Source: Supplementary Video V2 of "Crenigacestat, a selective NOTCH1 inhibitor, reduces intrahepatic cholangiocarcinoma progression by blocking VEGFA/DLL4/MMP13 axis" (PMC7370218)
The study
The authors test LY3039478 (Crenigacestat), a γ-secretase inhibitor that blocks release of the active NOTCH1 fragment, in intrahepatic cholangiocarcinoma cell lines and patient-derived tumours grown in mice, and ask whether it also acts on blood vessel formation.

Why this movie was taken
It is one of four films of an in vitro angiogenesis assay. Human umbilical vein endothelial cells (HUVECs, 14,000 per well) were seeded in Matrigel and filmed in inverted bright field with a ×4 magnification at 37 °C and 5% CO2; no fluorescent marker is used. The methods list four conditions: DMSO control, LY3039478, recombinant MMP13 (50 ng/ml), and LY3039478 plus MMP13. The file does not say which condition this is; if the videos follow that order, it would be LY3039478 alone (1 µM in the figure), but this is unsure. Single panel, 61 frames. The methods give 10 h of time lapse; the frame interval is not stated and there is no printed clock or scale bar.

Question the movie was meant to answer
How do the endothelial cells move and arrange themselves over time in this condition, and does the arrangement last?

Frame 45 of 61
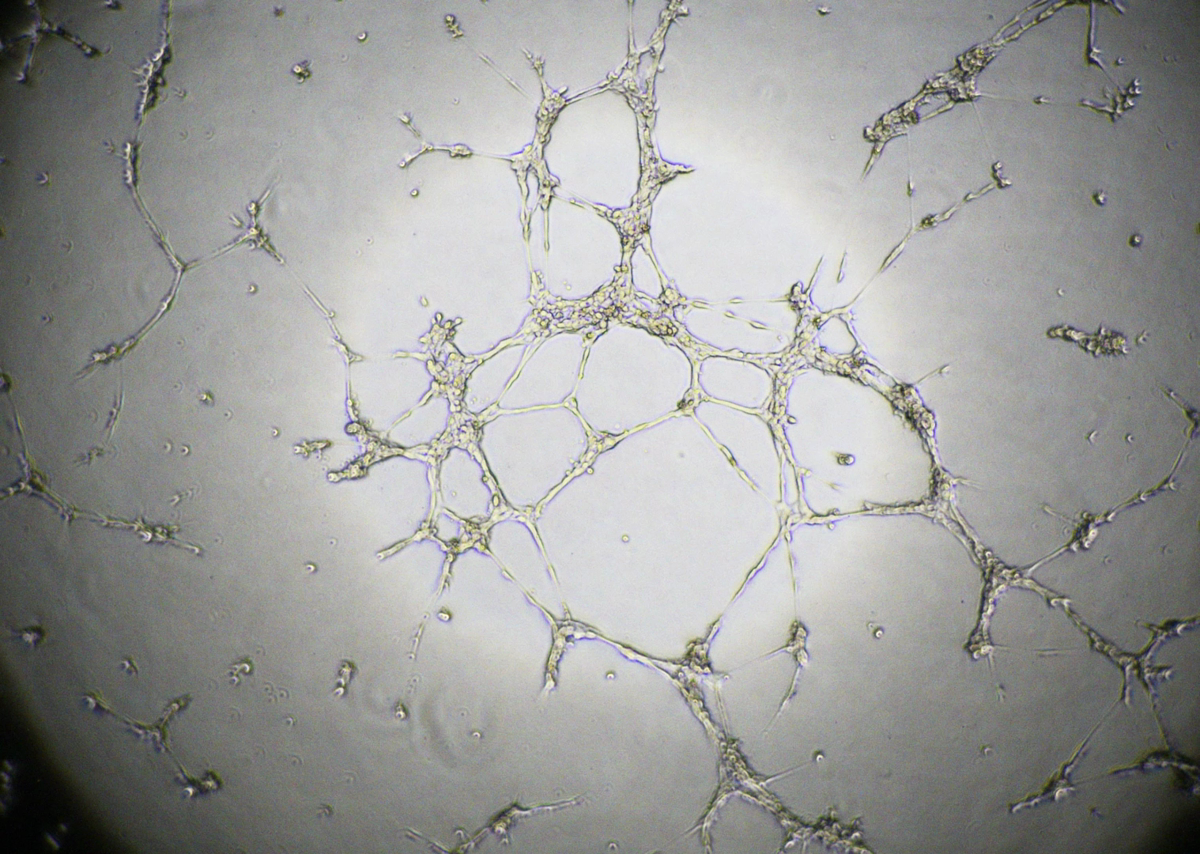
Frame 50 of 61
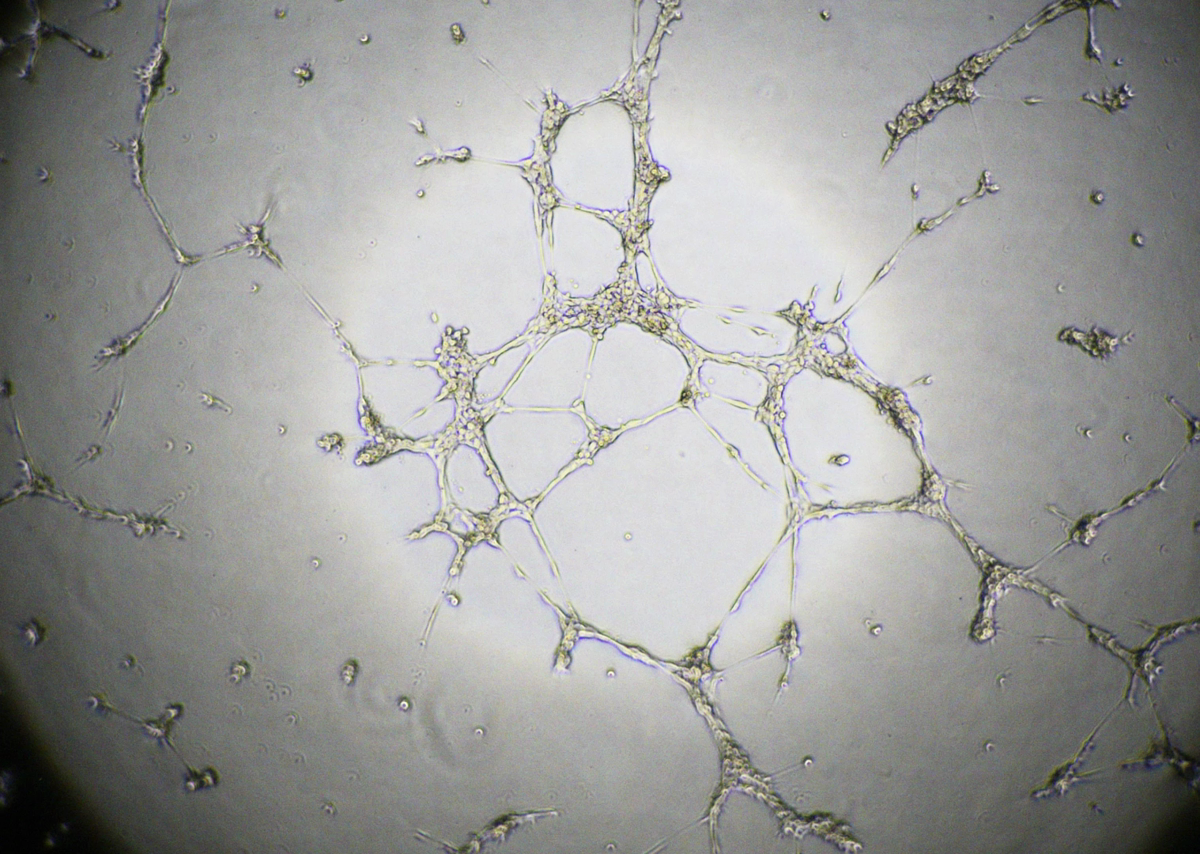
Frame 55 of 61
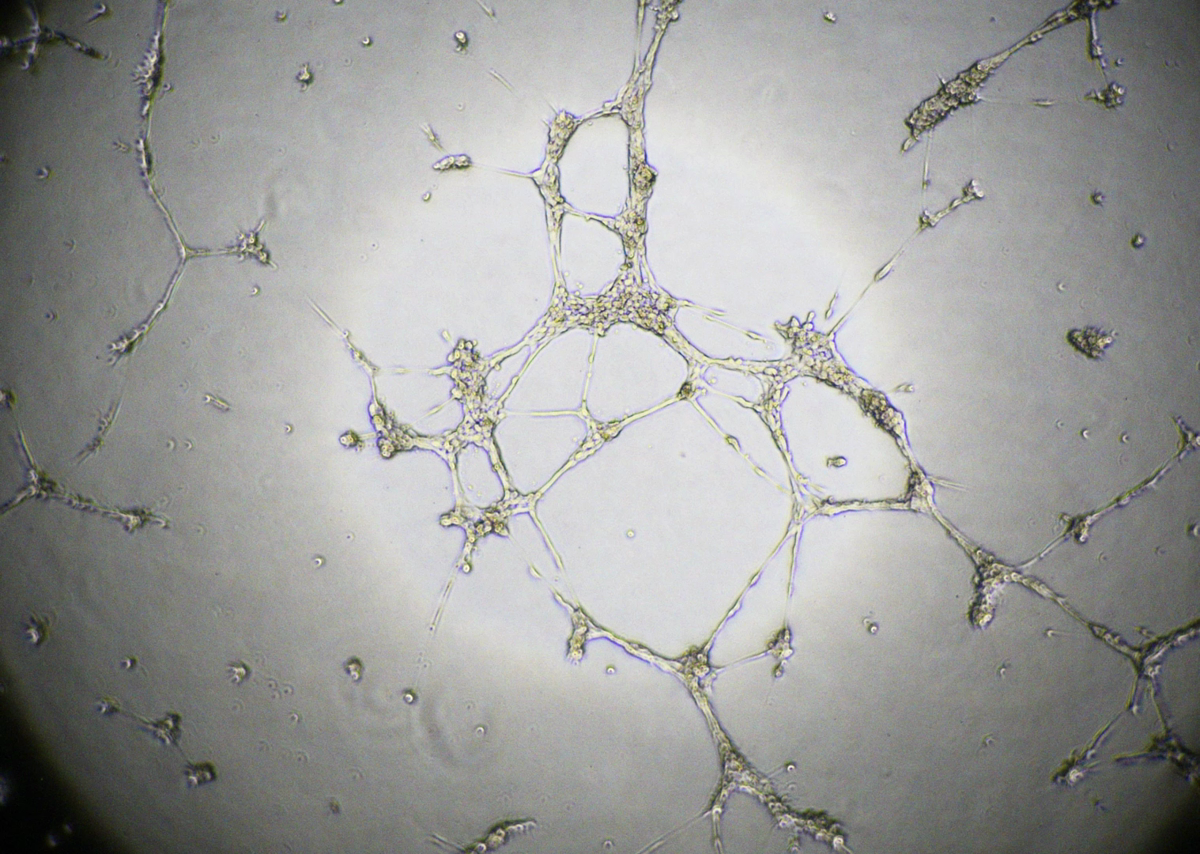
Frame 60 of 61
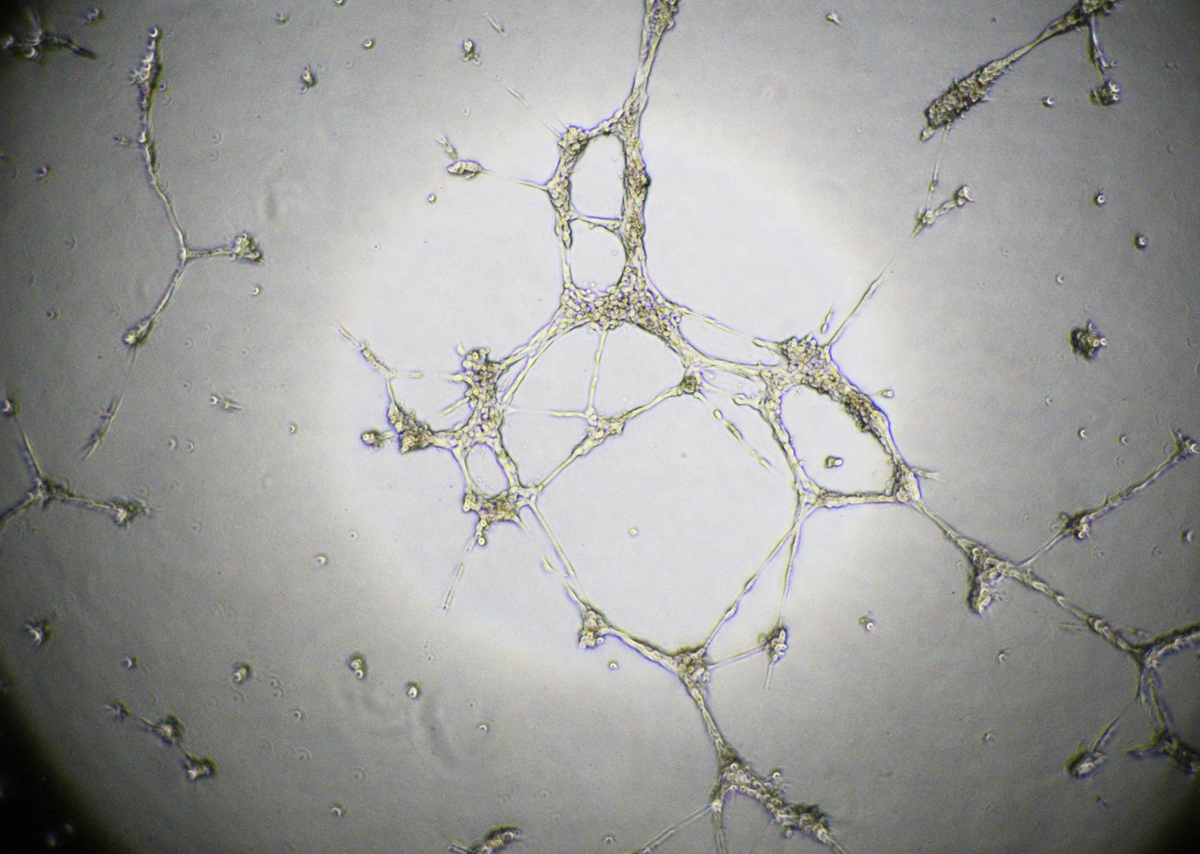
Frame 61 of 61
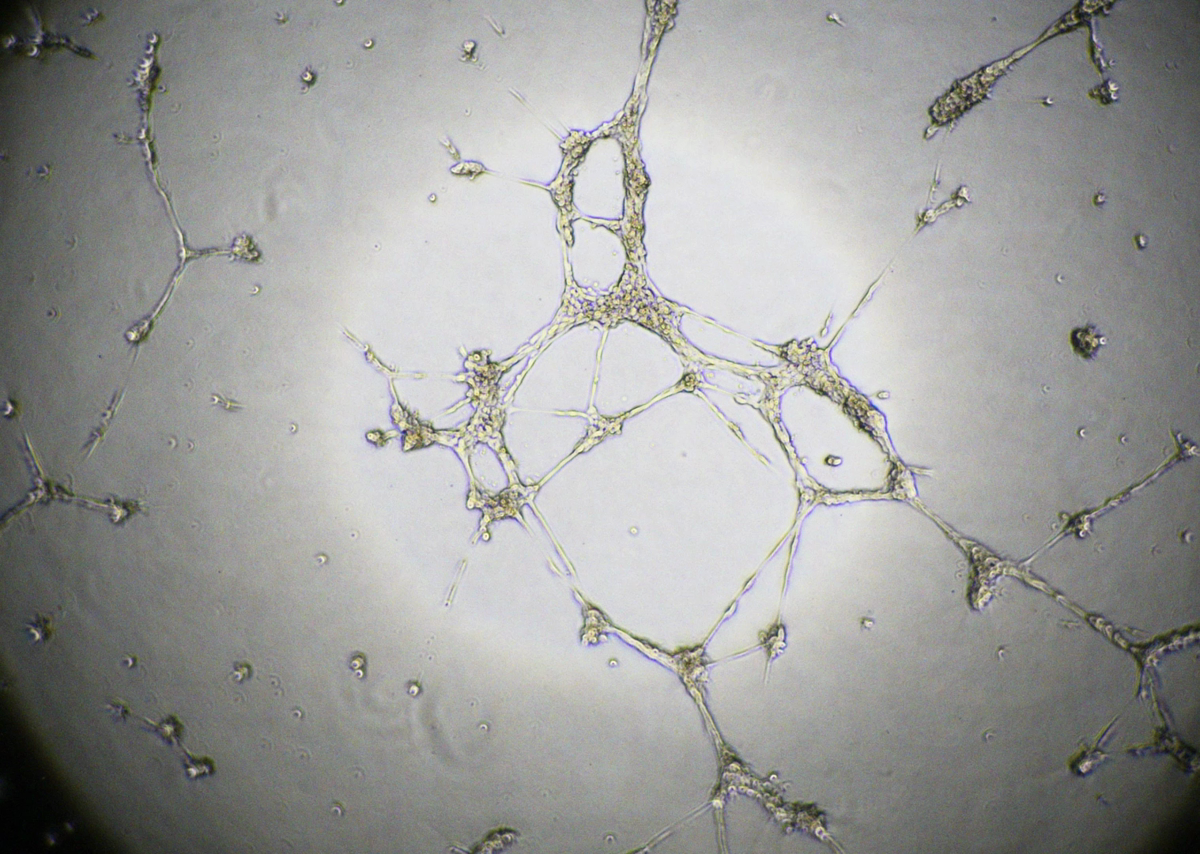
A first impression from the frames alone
Two three-way junctions merge into one four-way junction, like the first half of a foam T1 exchange. Frames show: from about frame 31 to frame 49 the three-way junction is joined to the lower cluster by a short cord segment. The segment is clearly shorter by frame 54 and almost gone by frames 59 to 61, so four strands meet near one point. Nothing breaks here, and the thin vertical and horizontal strands stay attached while the node slides. Established: in foams and epithelia a shrinking edge can form a four-way vertex and then swap neighbours. Inference: the network can coarsen by node sliding and edge loss as well as by rupture, with junctions behaving as mobile tension-balanced nodes. The earlier notes described only joining, thinning and breaking. The film ends before any new edge could appear.

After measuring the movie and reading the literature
Two cord junctions draw together, no exchange seen
In one film of blood-vessel-lining cells on a gel, a short cord between two junctions shrinks until the junctions nearly meet, but the one strand end that can be followed there thins to a thread and no new connection forms, so it looks like ordinary contraction and retraction of the network.

What cannot be tested comes first. Calling this half of a foam-type exchange needs a new edge to appear, and the film ends before one does. Calling tension the cause needs a force measurement or a cut, and there is none. This is one event in one well.

Endothelial cells on Matrigel join into a mesh, which then opens into fewer, thicker cords. The reader picked out a three-way junction drawn towards a small cell cluster below it. The shortening is real: the two nodes are about 57 px apart until about frame 43 and 25 px apart at frame 61. The border shared by the flanking holes roughly halves, though that measure is noisy. Both nodes move towards each other, and the change is relative, so stage drift cannot make it. The upper node is still distinct at frame 61: a four-way point is approached, not reached.

'Nothing breaks' needs correcting. From about frame 50 the horizontal strand is reduced to a thread on its left, and its thick body shortens from about 54 to 37 px after allowing for the node's own shift. No complete break is seen. The likeliest sequel, an inference, is loss of that strand.

The best reading is that a thick cord straightens and a weak junction is drawn into its cluster. The thick arms open from 137 to 171 degrees and the cluster moves up. Against this, 13 of those 34 degrees came before the edge began to shorten, and one thick segment beside the cluster also shortened, 93 to 82 px, while three other lengths held or grew. Growth of the cluster over the edge may contribute; its area was not measured.

Three short edges in this film are lost or shrink: two measured (57 to 25 and 47 to 17 px) and one by eye. None shows a clear exchange. One is ambiguous: at the left wall two strands end up entering separately, about 10 px apart, but an advancing aggregate swallows the site. In the companion films small holes close in 3 of 3 by eye, so nothing ties this to the drug; no clean merger was measured there.

The source paper shows stills and a tube-area chart (Fig. 6d) and does not describe the event in what I read. Segment regression and mesh loss in this same assay are published (PMC7360583), contraction and retraction on Matrigel too (PMC6834294), and merging mobile vertices are published for axons (PMC5478281). What is left is one measured example of a known kind of coarsening.

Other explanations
1. First half of a foam-like T1 (about 12%). For: two three-way nodes approach with the edge lost and no complete break. At the left wall, after a stub disappears, two strands enter the wall separately, about 10 px apart at frame 57, formally a neighbour exchange (1 ambiguous case). Against: by frame 61 those two insertions are hard to separate, the wall is an advancing aggregate (front x about 472 to 500) that may have engulfed the stub, no new edge is seen at the central site before the film ends, and one strand there is nearly a thread. The deciding test, a longer film, cannot be run. 2. Engulfment of the edge by a growing cluster (about 18%). For: the residual gap equals cluster width. Against as the sole cause: N1 moves (+23,+10) px. Cluster area was not measured, so a partial share is open. 3. Overlap, focus or drift (about 3%). Against: continuous tracking and sharp images; drift cannot change a relative distance. 4. Drug-specific effect (about 2%). Against: similar hole closure by eye in all 4 films; condition labels are inferred and there is one well per condition.

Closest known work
PMC7360583 (opened by keyword): nearest. HUVEC on Matrigel; meshes enlarge by segment regression or disruption, and regression of a segment can make a mesh disappear. Same assay and kind of edge loss; no two-junction merger in the passages read. PMC6834294 (opened by keyword): Matrigel patterning as contractility; long narrow clusters break and retract, holes merge, cells and gel move together; no vertex merger in the passages read. PMC5478281 (opened by keyword): axon networks coarsen by mobile vertices, likened to 2D foam coarsening, with a force balance at vertices and three vertices shown merging into one; same network event, different cells, adhesion zippering. PMC4133044 (opened by keyword): simulated endothelial networks with closure and bridging of lacunae. PMC8669669 and PMC8741771 (abstracts in search only): mesh fusion in perfused vessels; movable junctions under tension in filament networks. Left as new: one measured case of two HUVEC-cord junctions drawing together by movement of both.

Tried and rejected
Threshold-based hole labelling failed because holes leaked into one component in most frames; marker watershed was used and has scatter of about 10 px, and its second pair of holes only measures the long cord. The bead at (625,538) moves (+11,-7) px and is not a fixed reference; the fixed speck is probably dust and does not exclude stage drift. N1 angles at frames 57-61 are unreliable because rays enter the cluster. The first version's statements that nearby lengths all stay or grow, and that the speck rules out drift, were wrong and are withdrawn. Not run: cluster area over time, and a systematic count of shrinking edges in all four films.

